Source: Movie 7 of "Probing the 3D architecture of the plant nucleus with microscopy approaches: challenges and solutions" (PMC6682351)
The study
A review of ways to image plant nuclei in 3D and over time. As a case study, the authors film individual nuclei in living Arabidopsis roots, under heat stress or at regular temperature, and measure nuclear size, shape and heterochromatin content.

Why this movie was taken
It gives a long live record of nuclei in intact root tissue, for comparison between the two temperature conditions. A fluorescent chromatin reporter (shown in grey) marks the nuclei; denser chromatin is expected to look brighter. The exact reporter is not stated for this movie; a related root image uses H2B-RFP on a spinning disk confocal. Single panel, 61 frames, printed clock 0 h to 30 h, so about 30 min apart if evenly spaced. No scale bar is visible.

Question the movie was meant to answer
Do the shape, position and chromatin pattern of root nuclei change over 30 h in this condition, and if so how?

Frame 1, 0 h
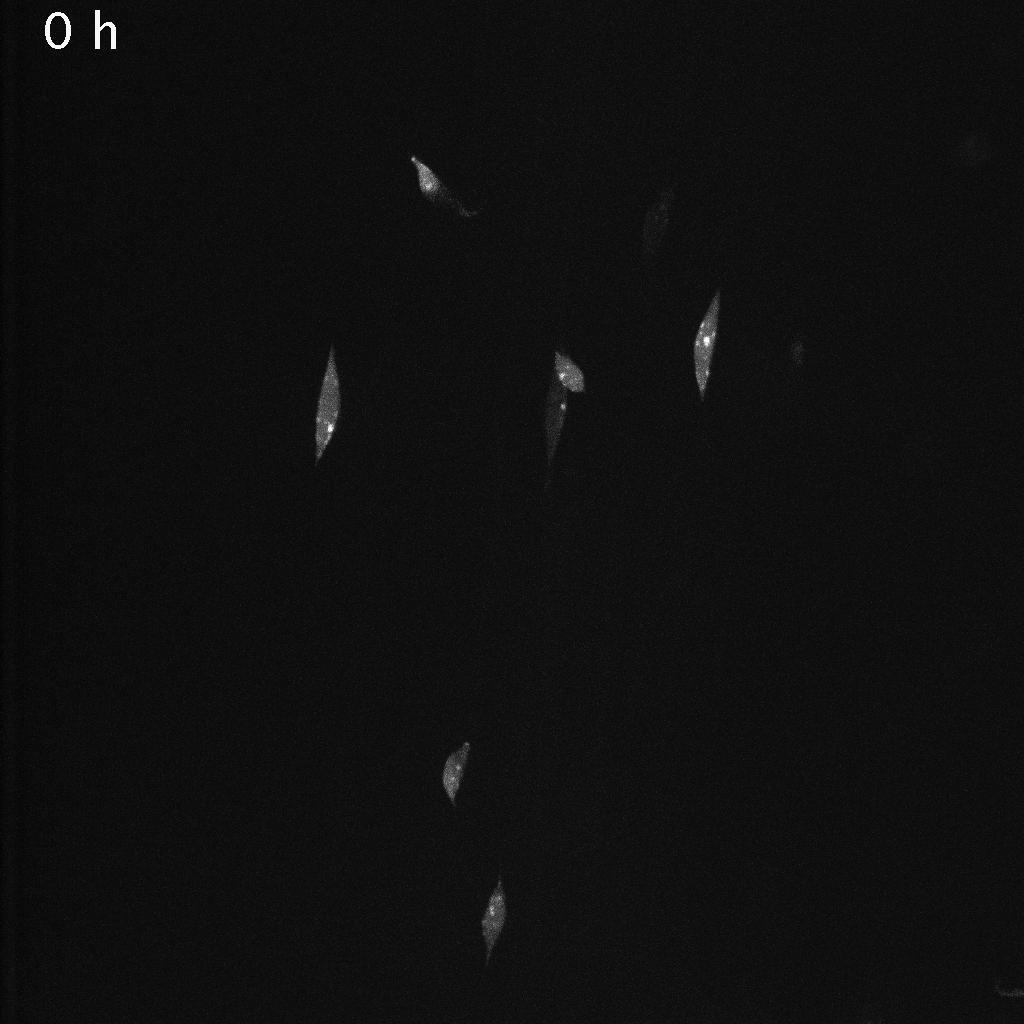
These are nuclei of living Arabidopsis root cells, most likely elongated, differentiated cells, since the nuclei are widely spaced, slender and show no mitotic figures. In such cells a large vacuole usually confines the nucleus to a thin layer of cytoplasm. Other work shows that its shape reflects a lamina-like CRWN protein network inside the envelope, set against pulling by actin and myosin XI-i through envelope-spanning linker complexes; the same motor system moves the nucleus along the cell. Inside, Arabidopsis heterochromatin gathers into chromocenters, compact clusters of centromeric and pericentromeric repeats, while gene-rich euchromatin fills the rest.

The recording asks whether this organisation holds over 30 h, probably without heat stress. At the start, most nuclei are spindles with pointed ends, roughly aligned with one another and presumably with the root axis. The chromatin reporter fills each one fairly evenly and peaks in a few compact foci, probably chromocenters, so heterochromatin is condensed. One nucleus near the top is drawn into a thin, bent tail, suggesting local pulling or squeezing. A short, blunt nucleus overlaps a dimmer spindle; they probably belong to cells at different depths. Dimmer nuclei may lie deeper or carry less reporter, so brightness alone does not report DNA content.

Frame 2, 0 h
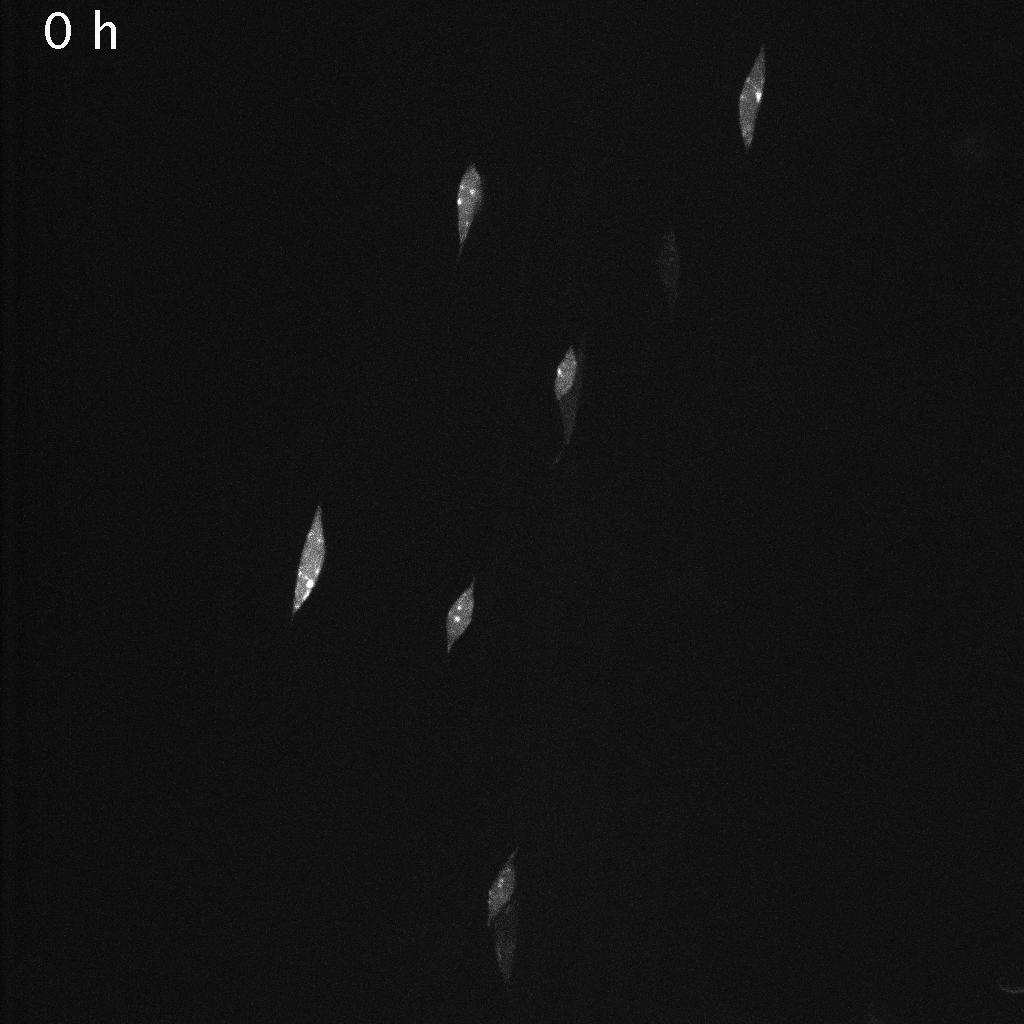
Several nuclei are probably travelling along their cells, each on its own course. With the clock still at 0 h, this takes less than an hour, probably about 30 min. Matched by position, shape and foci, the left spindle has moved down by more than its own length, while the right spindle and the short nucleus in the lower half have gone up by about two lengths. Opposite directions, with faint background structures fixed, argue against growth or drift of the whole root. Actin-based transport by myosin XI-i is the likely motor, though streaming cytoplasm could contribute. The matches are inferred, since nothing was recorded between.

The bent nucleus near the top is now a teardrop with a fine tail, so its distortion was probably transient force on a deformable envelope. The blunt central nucleus has swung into line with the others. Compact foci persist in the brighter nuclei, so movement and reshaping do not visibly disperse their chromocenters.

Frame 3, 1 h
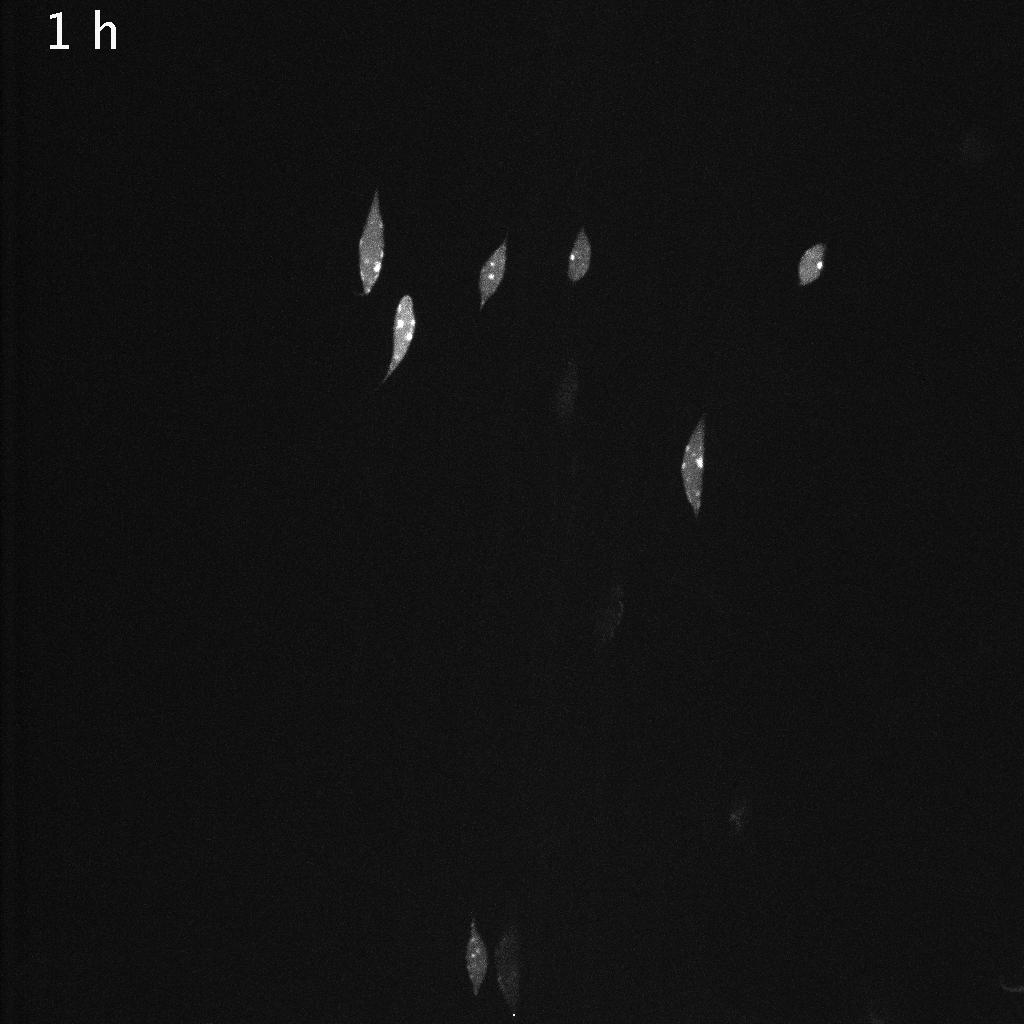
The nuclei keep travelling along their cells in both directions, and two seem to have reversed course over the past half hour or so. The left spindle, which had moved down, is now about three of its own lengths higher, while the right spindle, earlier moving up, has dropped by more than three. The short nucleus with two foci has continued upward. Reversals in separate cells fit actin-based transport on bidirectional tracks or changes in streaming better than a shared cue, though these frames show neither actin nor motors.

The foci serve as fingerprints for these matches: the left spindle's brightest focus still sits near its lower end, and the right spindle's on its flank. The chromocenters therefore seem to ride along in roughly fixed positions, without the nuclei flipping end over end. Both overlapping pairs have separated, supporting the idea that they lie in different cells. The tailed nucleus at upper left is probably the former teardrop, displaced downward, but that match is less certain. A compact nucleus at far right has newly come into view.

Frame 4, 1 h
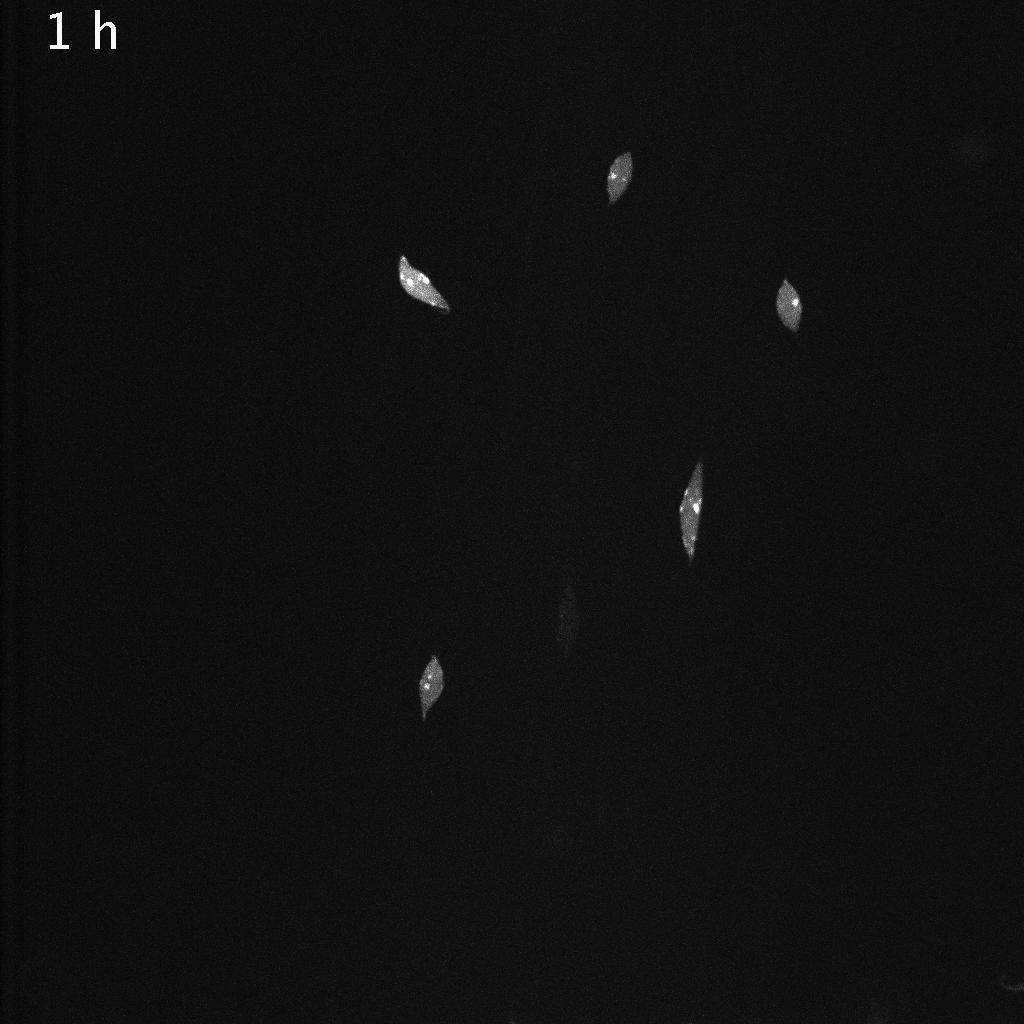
Nuclear transport continues at very different rates from cell to cell. Over about half an hour the right spindle has crept down by less than half its length, with its brightest focus still on the same flank. The short two-focus nucleus has reversed and run down by more than six lengths. Its brighter focus still lies just below the dimmer one, whereas the nucleus last seen at the bottom carried several foci in its upper half, so this is probably one fast nucleus rather than a newcomer from below. A fast mover beside a slow one suggests that each nucleus is pulled or carried intermittently within its own cell, perhaps as its actin cables rearrange.

The bright tailed nucleus has moved up slightly, and its narrow end now points to the opposite side, so force on its envelope has changed direction. Its foci stay compact in the broader half, so the chromocenters withstand this bending. The large left spindle and the pair at the bottom are no longer visible, probably because they moved out of the imaged field or depth; nothing shows division or death.

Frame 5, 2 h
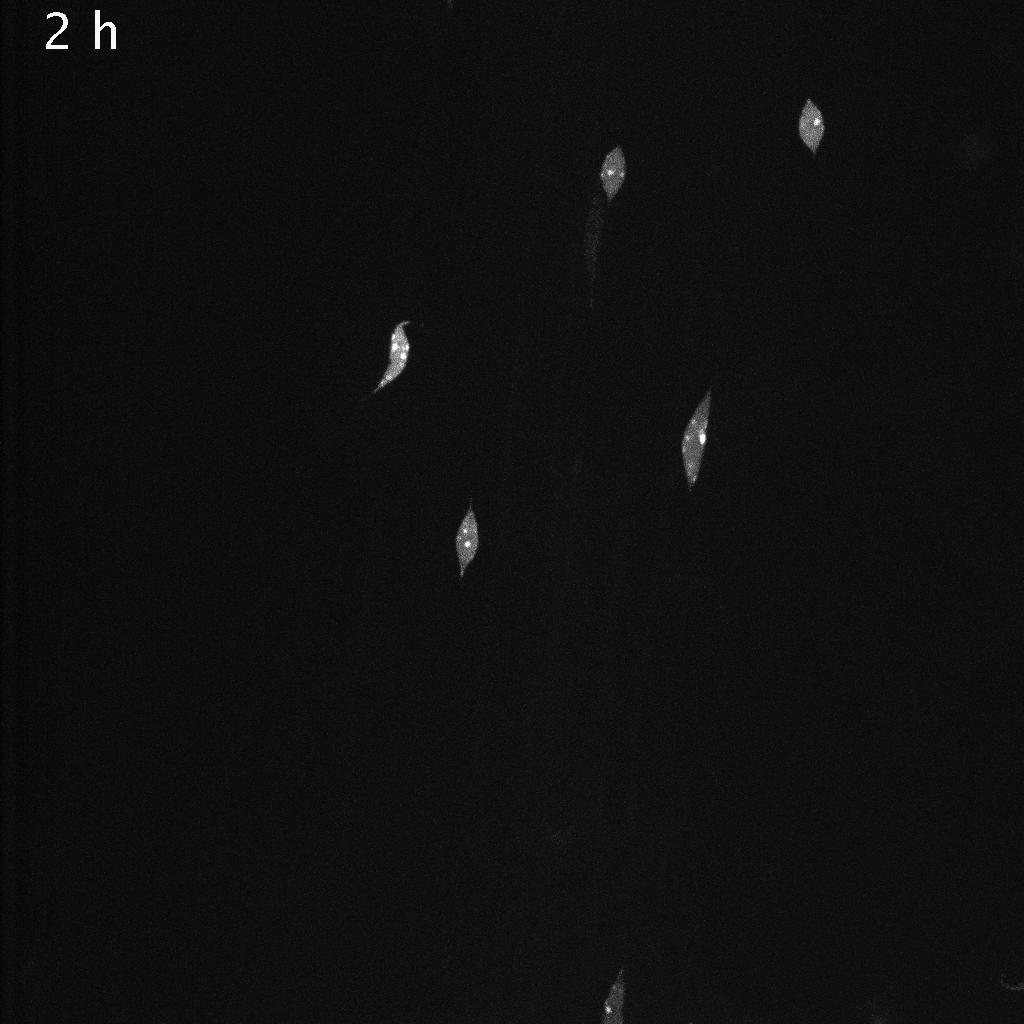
Nuclear transport remains independent in each cell, with stretches of travel, pause and reversal. Over this interval, probably half an hour, the compact nucleus at right has climbed more than three of its own lengths. The right spindle has turned from its slow descent and risen by about two-thirds of its length, while the topmost nucleus has barely moved. The lower two-focus nucleus, its brighter focus still below the dimmer one, has turned from its fast descent and gone up by about two lengths, so one nucleus reverses twice within about an hour and a half.

The bright tailed nucleus has moved down instead and is now S-shaped, with a hooked upper tip and a drawn-out lower tail. Its envelope is probably being pulled at both ends, perhaps by actin and myosin, or squeezed beside the vacuole. Its chromocenters remain compact. In the topmost nucleus the main focus has shifted from the flank toward the middle, suggesting a slight roll about its long axis rather than chromatin rearrangement.

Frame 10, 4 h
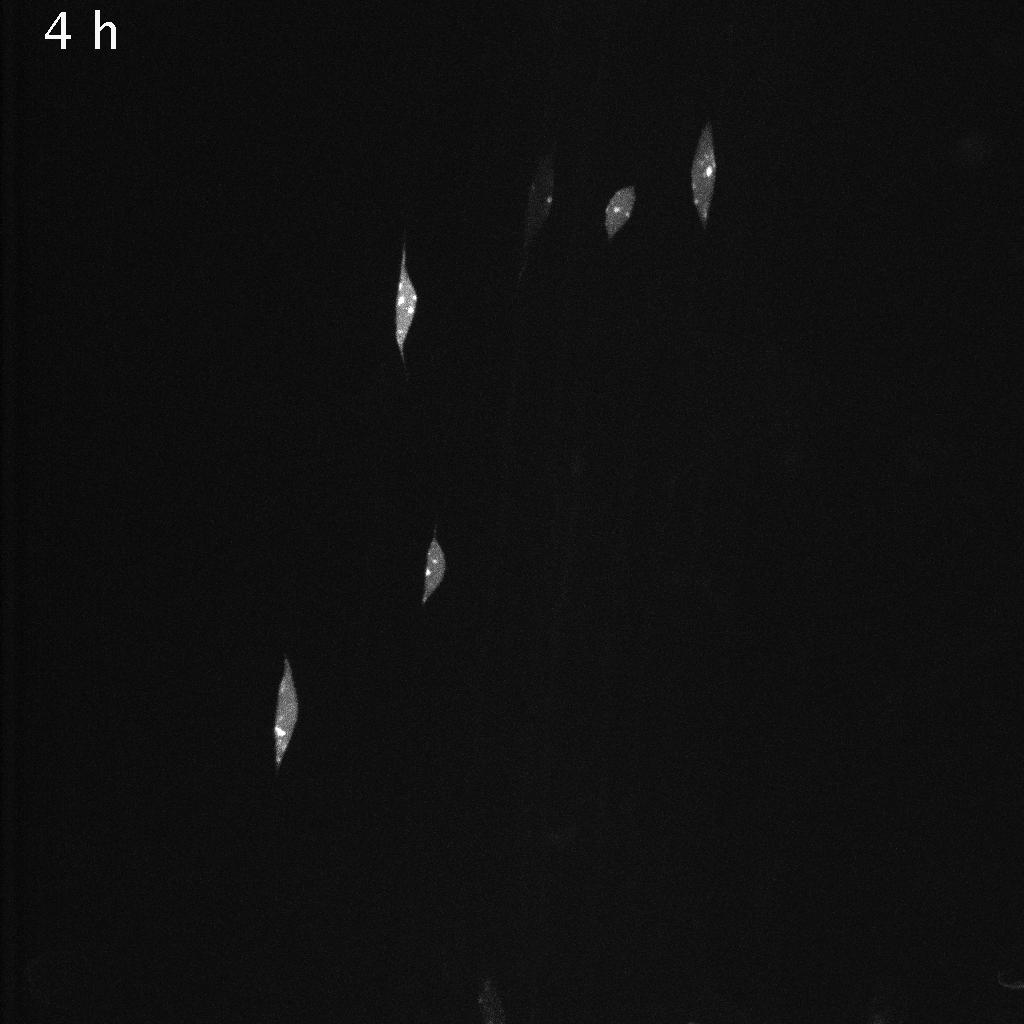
Nuclear transport runs as back-and-forth excursions rather than one-way migration. Over roughly two and a half hours, the right spindle first sinks by more than two of its own lengths, then climbs more than six and finally drops back part way. The two-focus nucleus rises about three lengths and returns within about an hour. The compact right nucleus drops about four lengths, climbs almost six to the field edge, then shows only as a dim blur well below and vanishes, probably by leaving the imaged depth. Meanwhile the short uppermost nucleus only tilts and shifts slightly; it may be anchored or lack productive pulling, probably by actin and myosin XI-i.

The formerly S-shaped nucleus has straightened into a symmetrical spindle with both tips drawn out, so its bending was reversible, and its several chromocenters remain compact. A large spindle with its brightest focus near the lower end has come back into view at left. It is probably the one lost around 1 h, supporting movement out of view rather than death.

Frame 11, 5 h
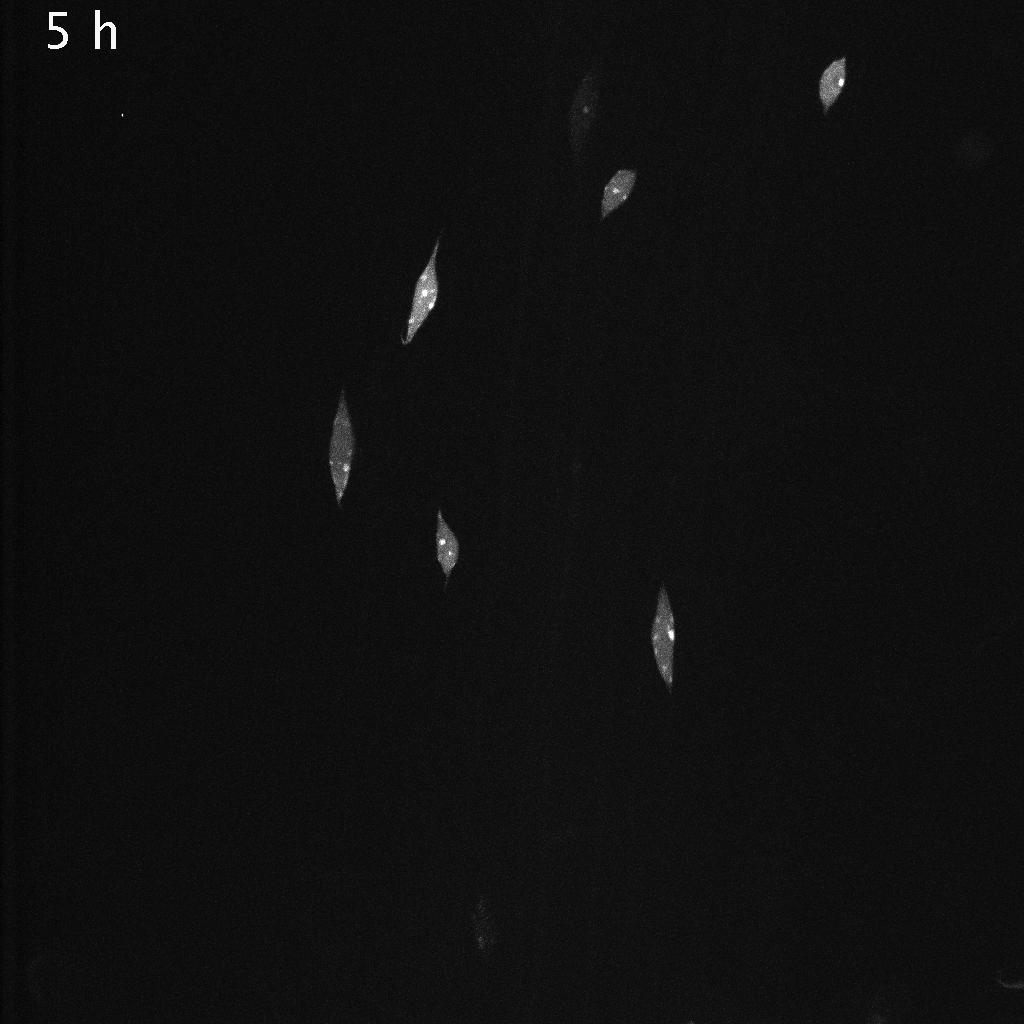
Long-range transport and near-stationary pulling continue side by side, so neighbouring cells still move their nuclei independently. Within roughly half an hour, the right spindle has run down by about four and a half of its own lengths, while the left spindle has climbed by about two and a half. The short uppermost nucleus has shifted only about a third of its length. A compact nucleus with one flank focus is back at upper right, probably the one that vanished, which favours travel out of view over death.

The two-focus nucleus has barely moved, yet its brighter focus now lies above the dimmer one and its thin tail points down instead of up. Rolling about the long axis cannot swap the order of foci along that axis, so the nucleus has probably turned end over end, and my earlier suggestion that nuclei travel without flipping does not hold for every cell. The tailed nucleus has tilted, with its lower tip hooked again, probably by renewed local pulling. Chromocenters stay compact throughout; the left spindle's dimmer focus could reflect rolling or depth.

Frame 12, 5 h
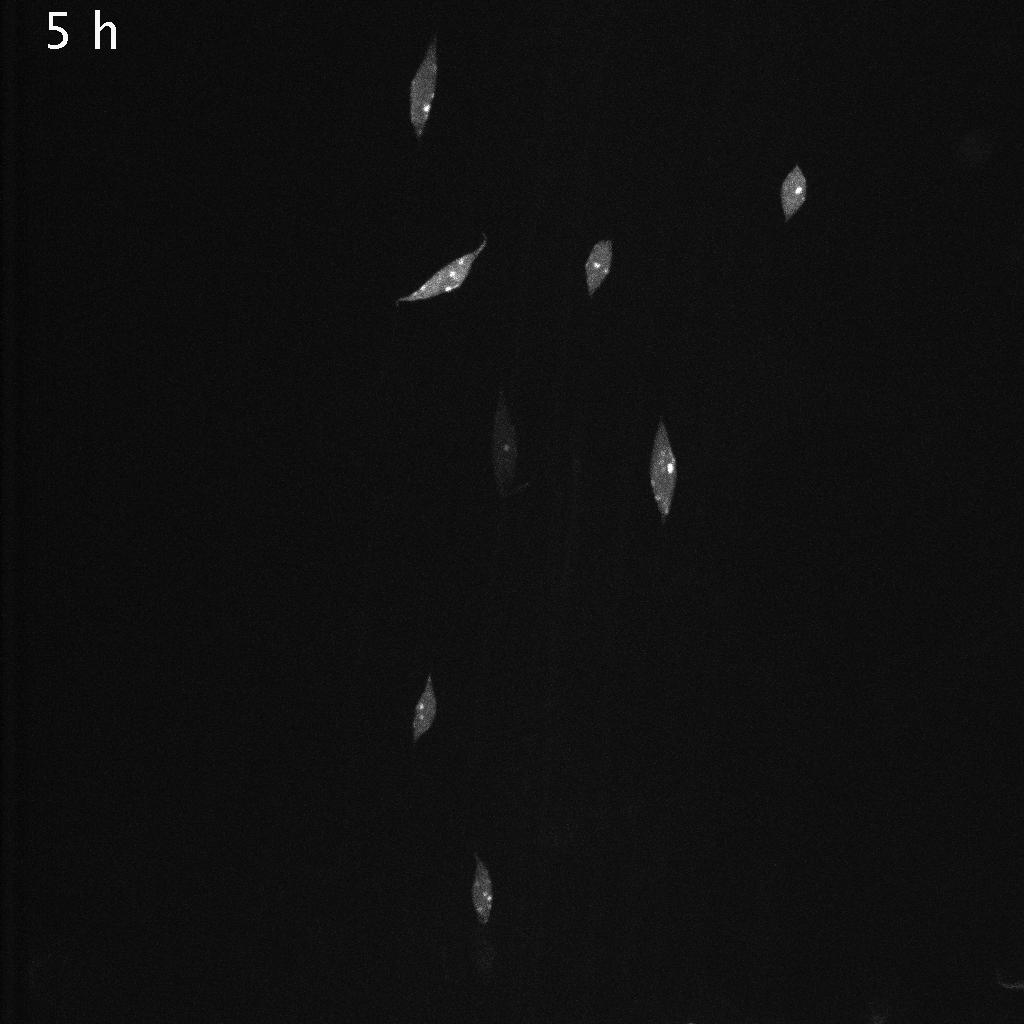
Nuclear transport continues in both directions, and a nearly stationary cell has started to move its nucleus. Within about half an hour, the short, formerly uppermost nucleus has descended by more than its own length, so my suggestion that it might be anchored does not hold; it was probably paused. The compact right nucleus has gone down by about two lengths and the two-focus nucleus by more than two and a half, while the right spindle has reversed and climbed more than one and a half. The left spindle has probably risen more than three lengths, and a dim one-focus spindle has descended about as far. Both inferred paths run parallel to the short nucleus's track, as expected along neighbouring cell files.

The tailed nucleus has swung obliquely across that axis, with both tips drawn out and hooked. Opposed pulling, perhaps along actin in a cytoplasmic strand crossing the vacuole, could produce this. Its several foci keep their order and compactness, so even strong reorientation leaves chromocenter arrangement largely intact.

